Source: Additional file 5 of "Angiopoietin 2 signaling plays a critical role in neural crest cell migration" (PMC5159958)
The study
The authors label neural crest cells in living quail embryos that carry a fluorescent endothelial marker, film both cell populations in the developing head by confocal time-lapse, and test what the secreted factor angiopoietin 2 does in neural crest migration.

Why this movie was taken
It is part of the basic description of the two populations behind the ear region (post-otic, rhombomere 6 level), with no angiopoietin 2 manipulation described. Tg(Tie1:H2B-EYFP) quail embryo, stage HH12, in whole-embryo culture. Green: endothelial cell nuclei (H2B-EYFP). Magenta: neural crest (H2B-cherry according to the caption). Single panel. Labels in the first frame mark the r6 stream, NT (neural tube, left edge) and the otic vesicle, outlined by a dotted line. A white dot, later a white line, appears to be the track of one green nucleus; the caption does not explain it. The methods give one z-stack every 8 min for time-lapses in general; no clock or scale bar is visible in the frames supplied.

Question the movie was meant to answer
How does an individual endothelial cell move, relative to the neural tube and the neural crest cells, at the level of the r6 stream?

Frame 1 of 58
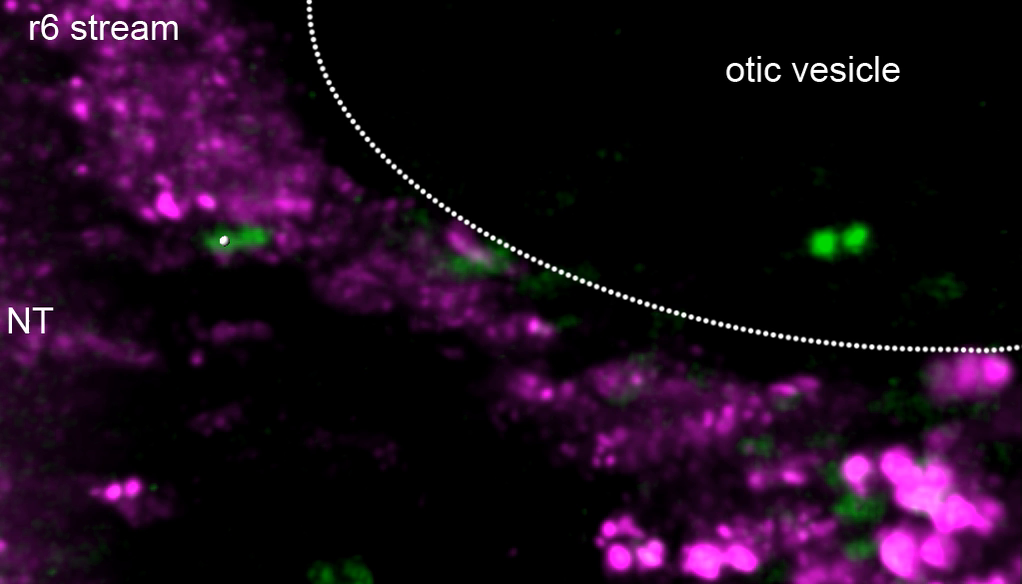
Two migratory populations share the mesenchyme between hindbrain and ear here. Neural crest cells leave the dorsal neural tube and, at r6, are known to skirt the otic vesicle toward the third branchial arch. Endothelial precursors arise in mesoderm, and in other avian work they move individually through the mesenchyme before joining vessels. Tie1-driven H2B-EYFP marks their nuclei, so the movie reports cell-body displacement but not protrusions or vessel walls. It asks whether one such cell travels with the crest, against it or independently, and how it moves relative to the neural tube.

The r6 crest is already well under way: H2B-cherry signal extends from beside the neural tube along the otic border to a cluster of large, bright, rounded nuclei farthest out. Much of the proximal signal is fine and punctate, so individual crest cells there are hard to resolve.

Endothelial cells are sparse near the neural tube. The marked one lies against the stream's edge, its signal elongated roughly along the neural tube-to-periphery axis, though it could be two abutting nuclei. Fainter endothelial nuclei lie amid the distal crest. A close bright pair within the otic outline may be recent daughters, probably above or below the vesicle, since its epithelium is normally avascular. Direction cannot yet be judged.

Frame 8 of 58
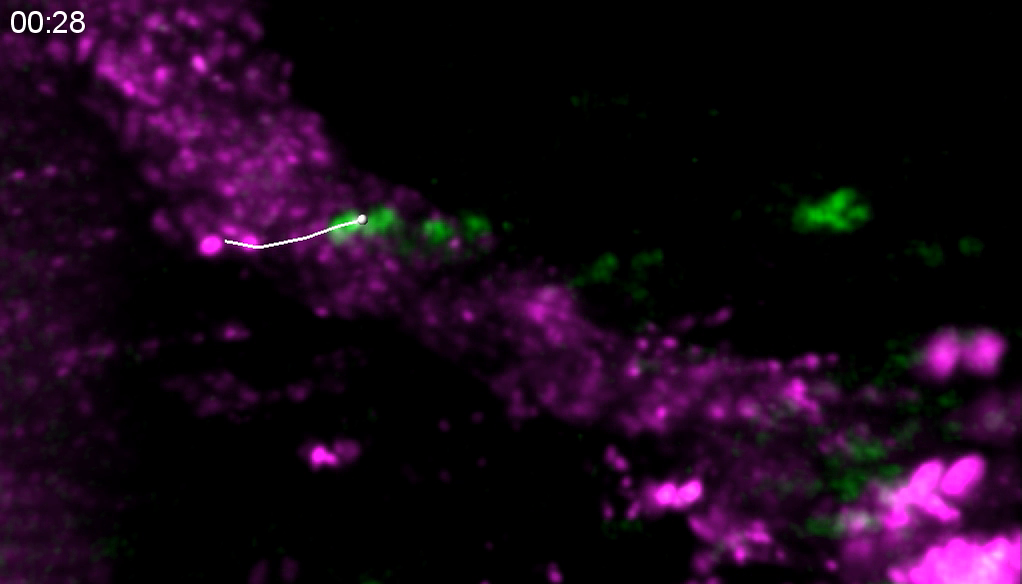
The marked endothelial cell is migrating away from the neural tube, in the same direction as the crest but faster than the crest beside it, and in doing so it cuts through the stream. Over the 28 minutes on the clock its nucleus makes its largest step between 0:07 and 0:14, then slows as it nears a second endothelial nucleus that has stayed close to the otic border. It starts on the edge of the stream away from the ear, overlaps crest signal by 0:14, and by 0:28 lies on the otic edge with crest on its other side. Because it leaves the bright crest spots next to it behind and closes on its neighbour, it is moving individually and not just being carried by tissue growth.

Depth is unresolved, so it may have passed over or under the crest and not between its cells. Crest speeds vary: a bright pair outside the stream travels outward even farther than the endothelial cell. Both populations probably use the same permissive mesenchyme or share guidance cues, but following one another is not shown. The slowing may reflect contact with the neighbour, though nuclei alone cannot show this.

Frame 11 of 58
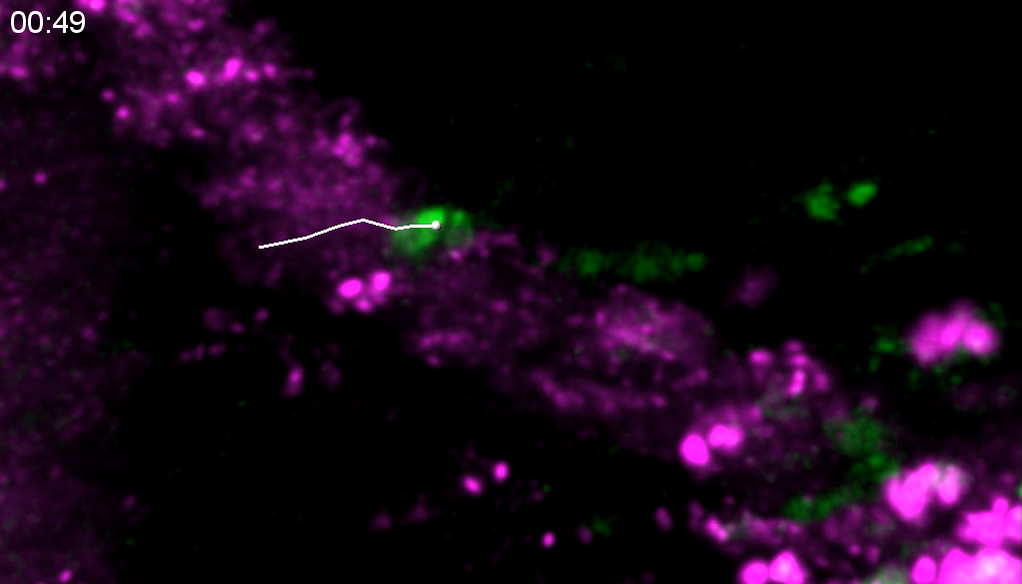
The marked endothelial cell keeps migrating outward along the otic side of the crest stream. Over these 21 minutes its largest step comes first, followed by two shorter, similar steps with only a slight change of heading. It has reached the region where its endothelial neighbour lay without stopping. Two endothelial signals now abut there, but the neighbour faded or changed depth on the way, so I can't tell whether both cells are present. If they did touch, contact did not arrest migration, so my earlier contact explanation for the slowing is weaker.

The bright crest pair that had fallen behind appears to accelerate and is now closing on the endothelial cell. The two cell types therefore share a direction but set their own pace, which argues against tight coupling. Endothelial signal near the vesicle shifts much less, so tissue drift cannot explain the advance. Fainter endothelial nuclei now form a line ahead, perhaps a path or an early vascular cord, though nuclei do not reveal connections.

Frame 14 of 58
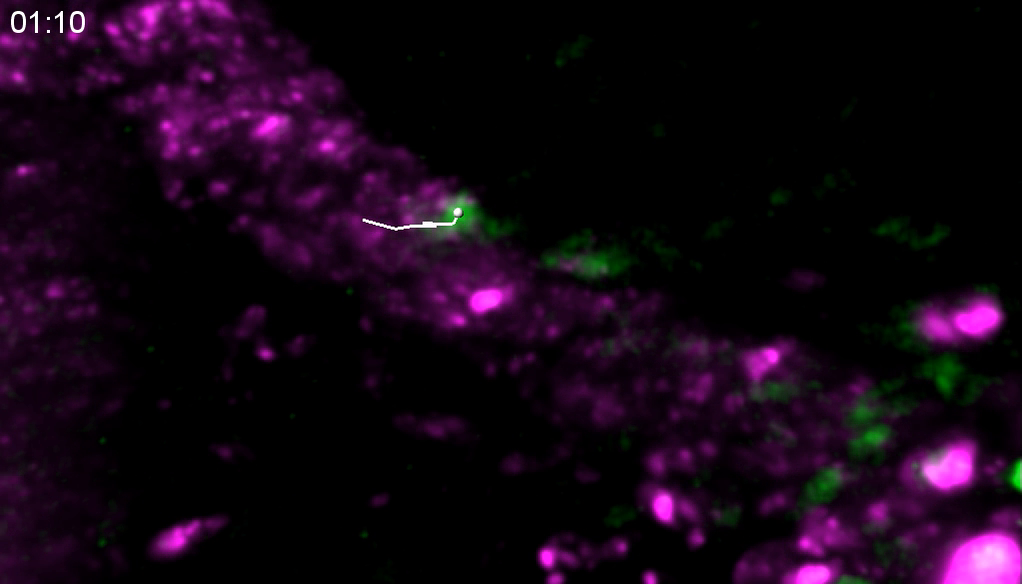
The marked endothelial cell has nearly stalled. It makes a small step back toward the neural tube, recovers with one outward step, then moves slightly toward the otic vesicle, so its net advance over 21 minutes is small. The step back could be centroid error, since the two abutting signals have given way to one smaller, fainter patch, and a nucleus can rock inside a cell that stays put. The slowdown itself is clearer.

Meanwhile the bright crest pair keeps moving outward, draws level and passes the endothelial cell. This reverses the earlier overtaking and strengthens the case that each population sets its own pace. Finer crest signal now overlaps the endothelial cell's rear. Crowding may slow it, or it may be pausing to reorient protrusions, but H2B cannot distinguish these.

The crest cells are not uniform either: another bright pair shifts away from the otic side of the stream, and an elongated crest cell appears beside the neural tube. The endothelial signal ahead stays separate from the marked cell, so no joining is evident.

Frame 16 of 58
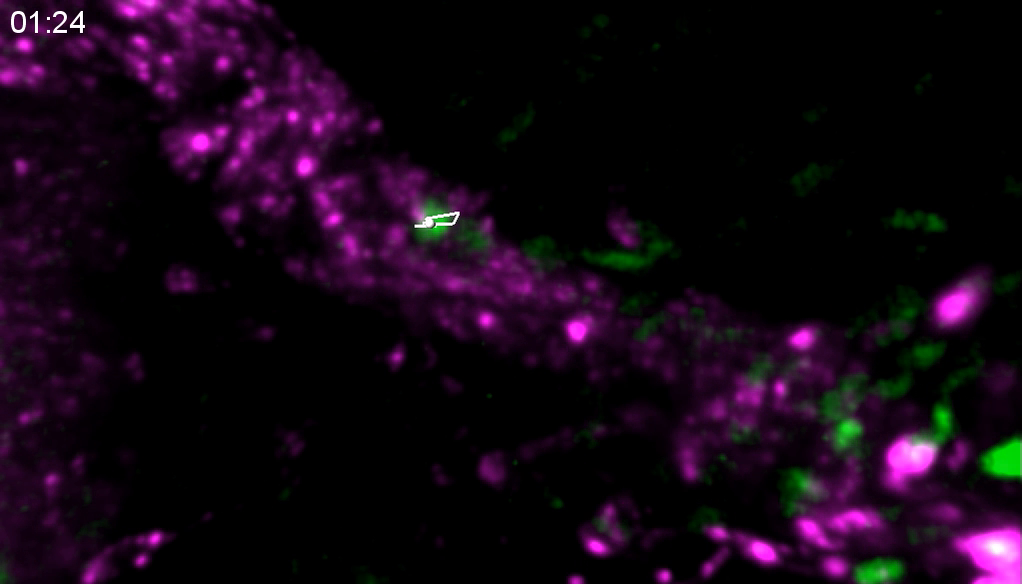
The marked endothelial cell reverses, stepping back toward the neural tube almost entirely in the first 7 minutes and then barely moving, so it gives up part of its earlier advance. Tissue drift is a poor explanation: the bright crest pair beside it continues outward, as do crest cells on the side of the stream away from the ear, and the endothelial signal ahead is also displaced outward. This larger reversal makes a real backward movement more likely than the centroid error I suggested earlier, although a fainter endothelial signal lies just outward of the marked one, so the track may have switched nuclei.

Fine crest signal now extends past the cell on its otic side, so it appears within the stream without being carried by it. Probably it has lost its leading protrusion and is repolarising; crowding or contact repulsion could do the same. Farther out, a large bright crest cell also shifts inward, so neither population moves strictly one way.

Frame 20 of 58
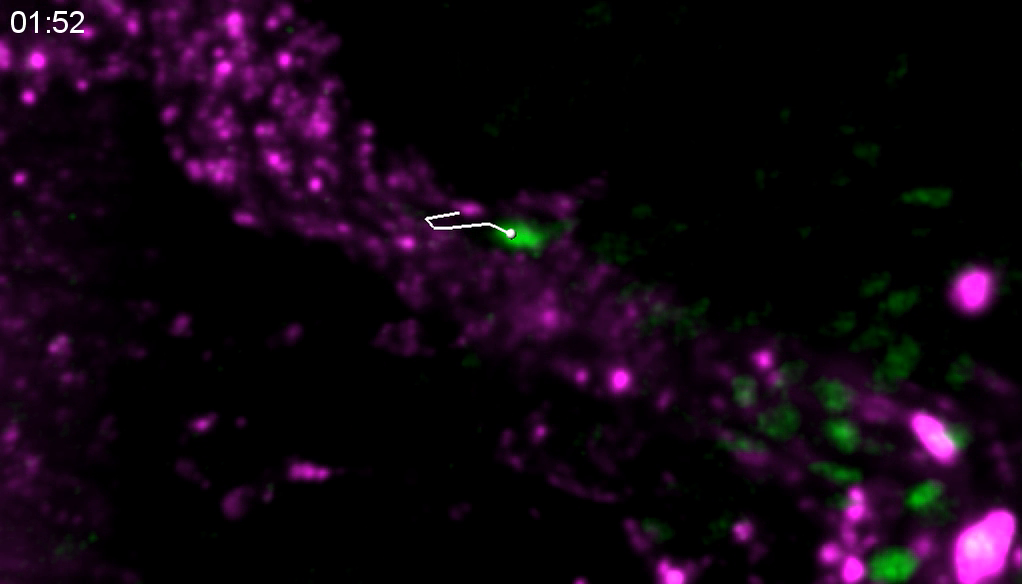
The marked endothelial cell recovers from its reversal and migrates outward again. It hardly moves for the first 7 minutes, accelerates to its largest step between 1:38 and 1:45, then continues with a slight turn away from the ear. The crest around it shifts outward only about a fifth as far during that largest step, so tissue drift cannot account for it. The pause-reversal-restart pattern fits loss and re-establishment of a leading protrusion, though H2B shows only the nucleus. The cell has reached the area of the fainter signal ahead, so a switch of nucleus is still possible, but no clear endothelial nucleus remains behind.

Crest cells extend along its otic side, yet it moves again, so crowding does not block it permanently. The bright crest pair advances less and veers farther from the ear, which again points to independent pacing.

Distally, an endothelial nucleus lies stretched along the flank of a bright crest nucleus at 1:38, and both change shape. By 1:52 one endothelial signal stands clear of the crest cell while a sliver still hugs its flank, so either the nucleus slid past and a second one stayed, or a new one came into view. Contact between the two types can persist, at least in projection.

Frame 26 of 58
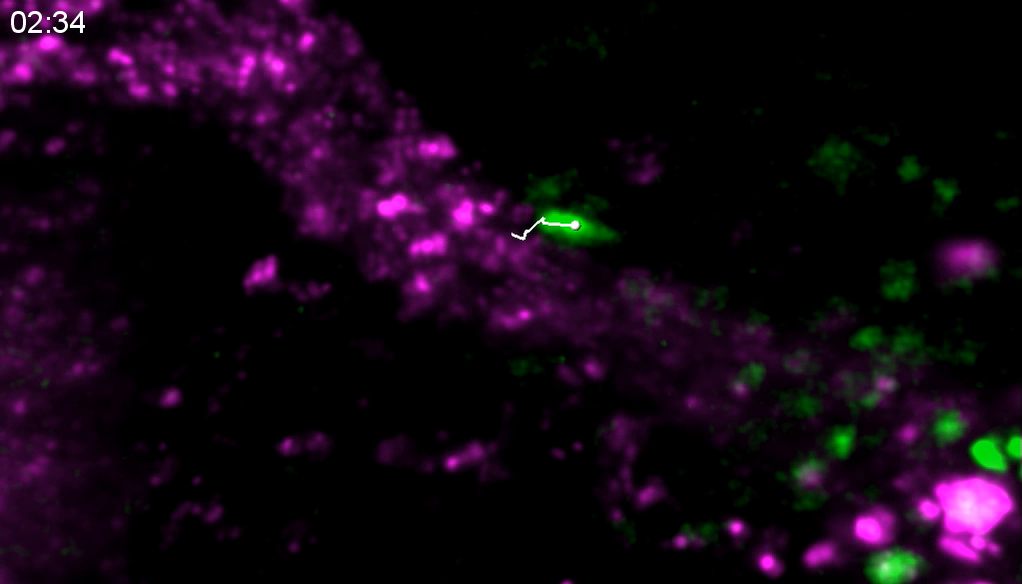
The marked endothelial cell goes through another stop-and-go cycle: it stalls from 1:59 to 2:13, then moves outward in two bursts, the first veering toward the ear and the larger second one, at the end, heading away from the neural tube. Its nucleus is compact at 2:06 and tapers outward by 2:34, as expected if the cell has repolarised and is being drawn behind a new leading process, although H2B does not show one.

Dense crest signal advances along the stream until, by 2:34, bright crest spots lie behind the cell, which now sits at the stream's otic edge. The restart could therefore be crest contact pushing or repelling it, or simply its own rhythm; proximity alone cannot decide.

Distally, endothelial signal stays against the bright crest cell until 2:13. The crest cell then leaves it and moves against a larger crest nucleus, while the endothelial nucleus shifts much less.

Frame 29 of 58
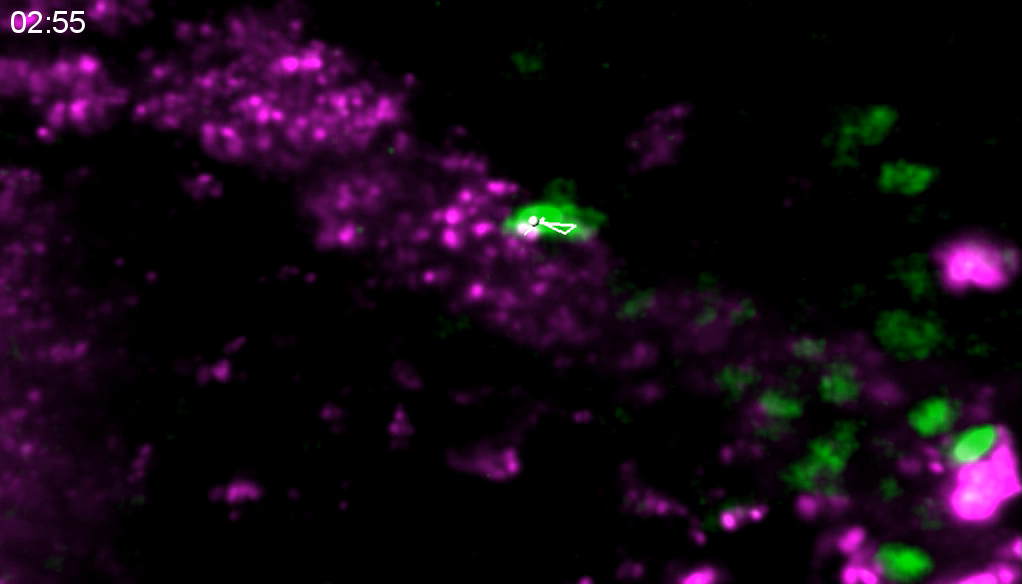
The marked endothelial cell reverses again. It gives up all of its last outward burst and slightly more, first slipping slightly away from the ear, then taking its largest step toward the neural tube between 2:41 and 2:48 and a smaller one by 2:55. The bright crest nucleus far out on the ear side barely shifts, so tissue drift is not the cause.

Its H2B-EYFP signal changes from tapered to lobed and extends neural-tubeward, while its outer end stays nearly in place. The nucleus may be stretching as the cell repolarises, or two abutting nuclei may be exchanging the tracking point, which would exaggerate both burst and retreat. Because the signal now moves into overlap with crest nuclei behind it, my earlier suggestion that crest pushed or repelled it looks weaker.

Distally, a bright endothelial nucleus comes to overlap a large crest cell, then lies elongated along its flank, as if deformed by contact, though depth could mimic this.

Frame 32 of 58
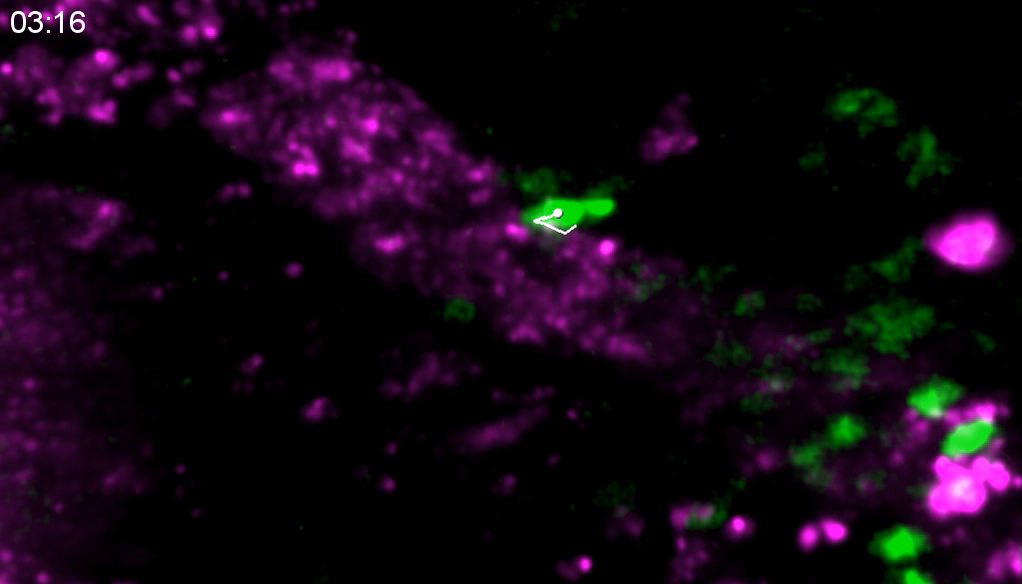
The marked endothelial cell stops retreating and migrates outward again, slightly toward the ear. It takes a small step by 3:02, pauses until 3:09, then makes its largest step by 3:16, recovering only part of the lost ground. From 3:02 its H2B-EYFP signal has a small bright lobe at the outer end, joined to the main body by a narrow neck. The nucleus may be squeezing forward behind a new leading process, but a second abutting nucleus remains possible.

The crest stream advances farther. Its dense proximal signal reaches the cell's rear, and crest signal also extends past it on the side away from the ear, while isolated crest nuclei on the ear side shift little. The crest therefore streams past a cell that moves back and forth, again without carrying it.

Distally, the large crest signal breaks into rounded lobes, and beads of crest signal appear across the neighbouring endothelial nucleus. This could be a dying crest cell fragmenting, or several overlapping cells. The endothelial nucleus stays between them, briefly stretching at 3:09.

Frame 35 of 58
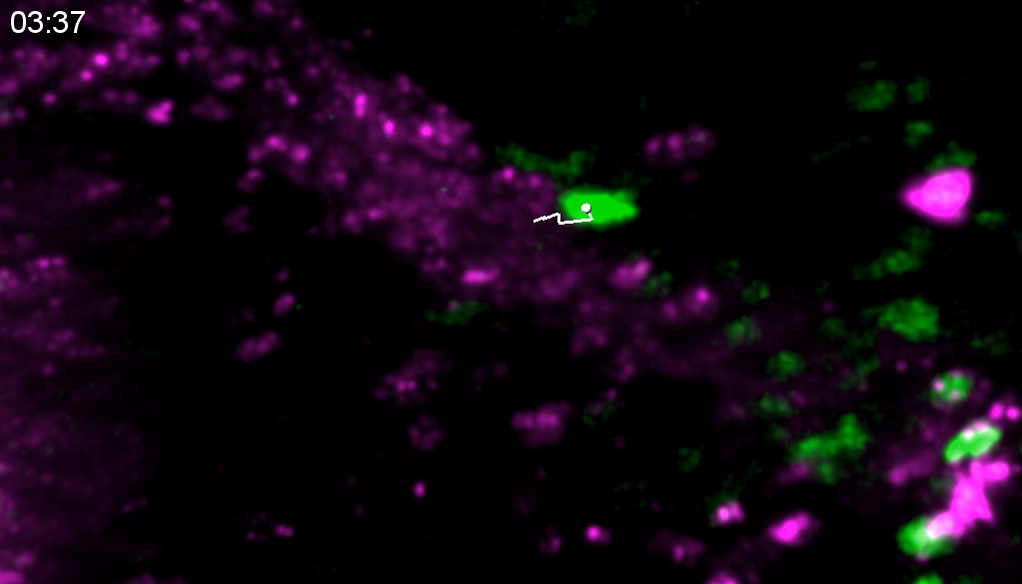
The marked endothelial cell completes another stop-and-go cycle. It stays almost in place until 3:23, makes one large outward step by 3:30, then by 3:37 slips back slightly and toward the ear. Neighbouring crest nuclei on the ear side barely shift during the burst, so tissue drift is not the cause. The narrow neck in its H2B-EYFP signal disappears and the lobe and main body merge into one smooth elongated nucleus, its rear following the front outward. This favours a single nucleus being pulled through a constriction, as I suggested earlier, although two overlapping nuclei would look similar.

Dense crest signal remains just behind the cell while brighter crest nuclei lie ahead of it on the side away from the ear, so it is still not simply carried along.

Distally, the lobed crest mass elongates to overlap another endothelial nucleus, and crest beads lie over two more. Dispersing, possibly engulfed, fragments of a dying crest cell would fit, but so would several live cells overlapping in depth.

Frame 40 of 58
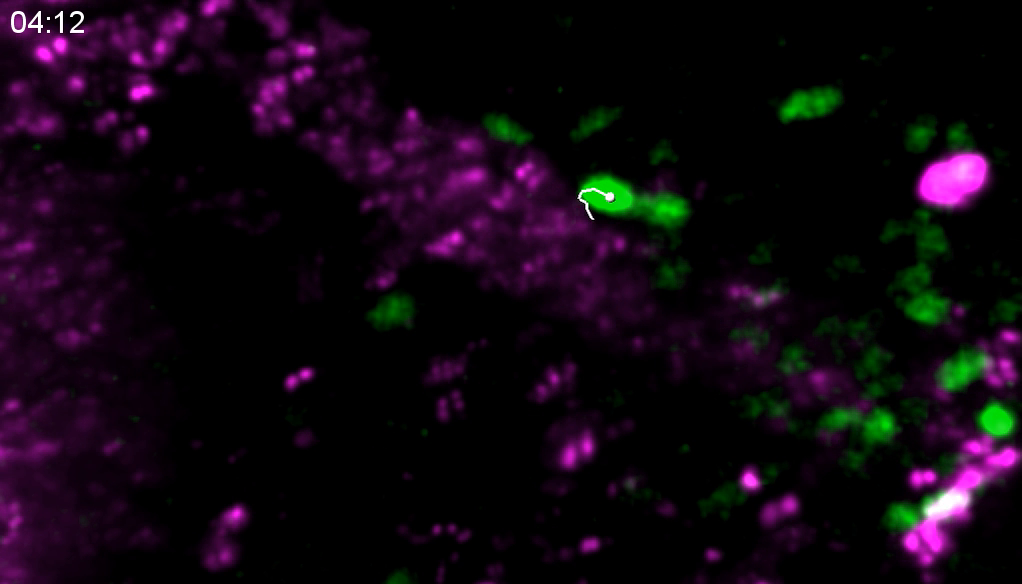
The marked endothelial cell pauses, then resumes outward migration. Until 3:58 it makes little outward progress and slips back slightly at 3:51. It also shifts toward the ear then, but a bright crest nucleus farther out does the same, so that part is probably tissue drift. It then takes two outward steps by 4:12, the first while that crest nucleus holds still.

Its H2B-EYFP signal resolves into a larger rear body and a dimmer outer one that advances farther, widening the gap. Two closely following cells now fit better than the single squeezed nucleus I favoured, so some earlier bursts and reversals may be tracking switches. A thinly bridged, lobed nucleus remains possible.

Another endothelial nucleus near the ear moves toward the neural tube instead, so endothelial cells do not all share the crest's outward direction.

Distally, the crest mass draws into a beaded string overlapping endothelial signal, while the bright endothelial nucleus beside it becomes round and loses its crest overlap. This suggests changing contact, though not necessarily engulfment.

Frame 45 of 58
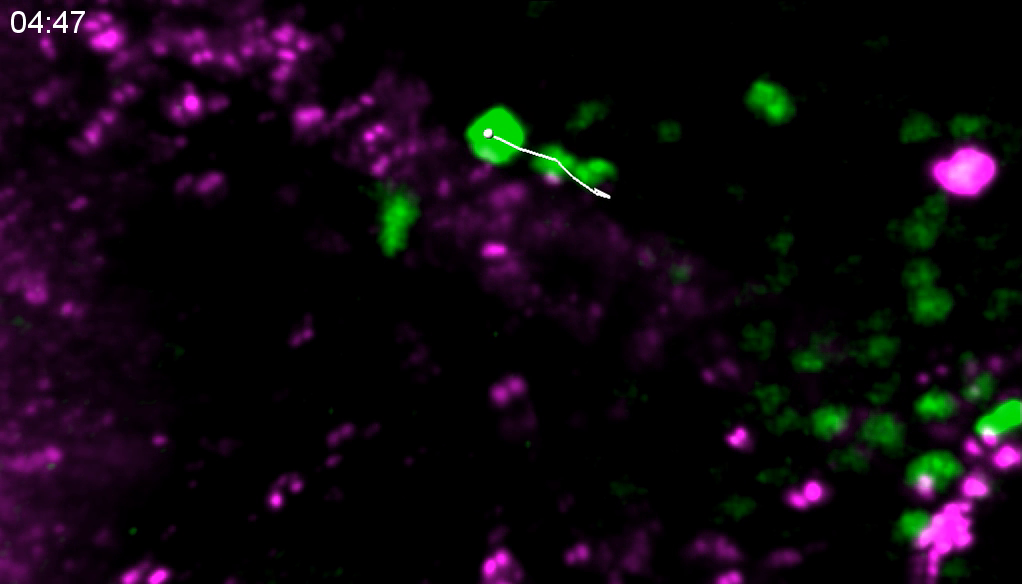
The marked endothelial cell makes a sustained reversal toward the neural tube, sliding back along the otic edge of the stream while the crest beside it goes on migrating outward. It steps back by 4:19, then keeps going for the whole 35 minutes, with its longest steps after 4:33, and loses about a third of its outward gain. Crest spots in the stream keep shifting slowly outward over the same steps and the large distal crest nucleus hardly moves, so tissue drift does not explain the retreat: the two populations are now travelling in opposite directions. VEGF helps build the vessel plexus around the neural tube in avian and mouse embryos (PMC7793711); whether it turns this cell is a guess.

The outer endothelial body lags behind and later appears as two lobes. That separation makes two neighbouring cells far likelier than the single bridged nucleus I considered.

By 4:40 the marked H2B-EYFP signal is large and round, suggesting less squeezing or early mitotic rounding. However, it has just met a fainter endothelial nucleus that can no longer be distinguished, so overlap could explain the size.

Distally, the crest string compacts into a clump, while the bright round endothelial nucleus elongates again, consistent with reversible deformation.

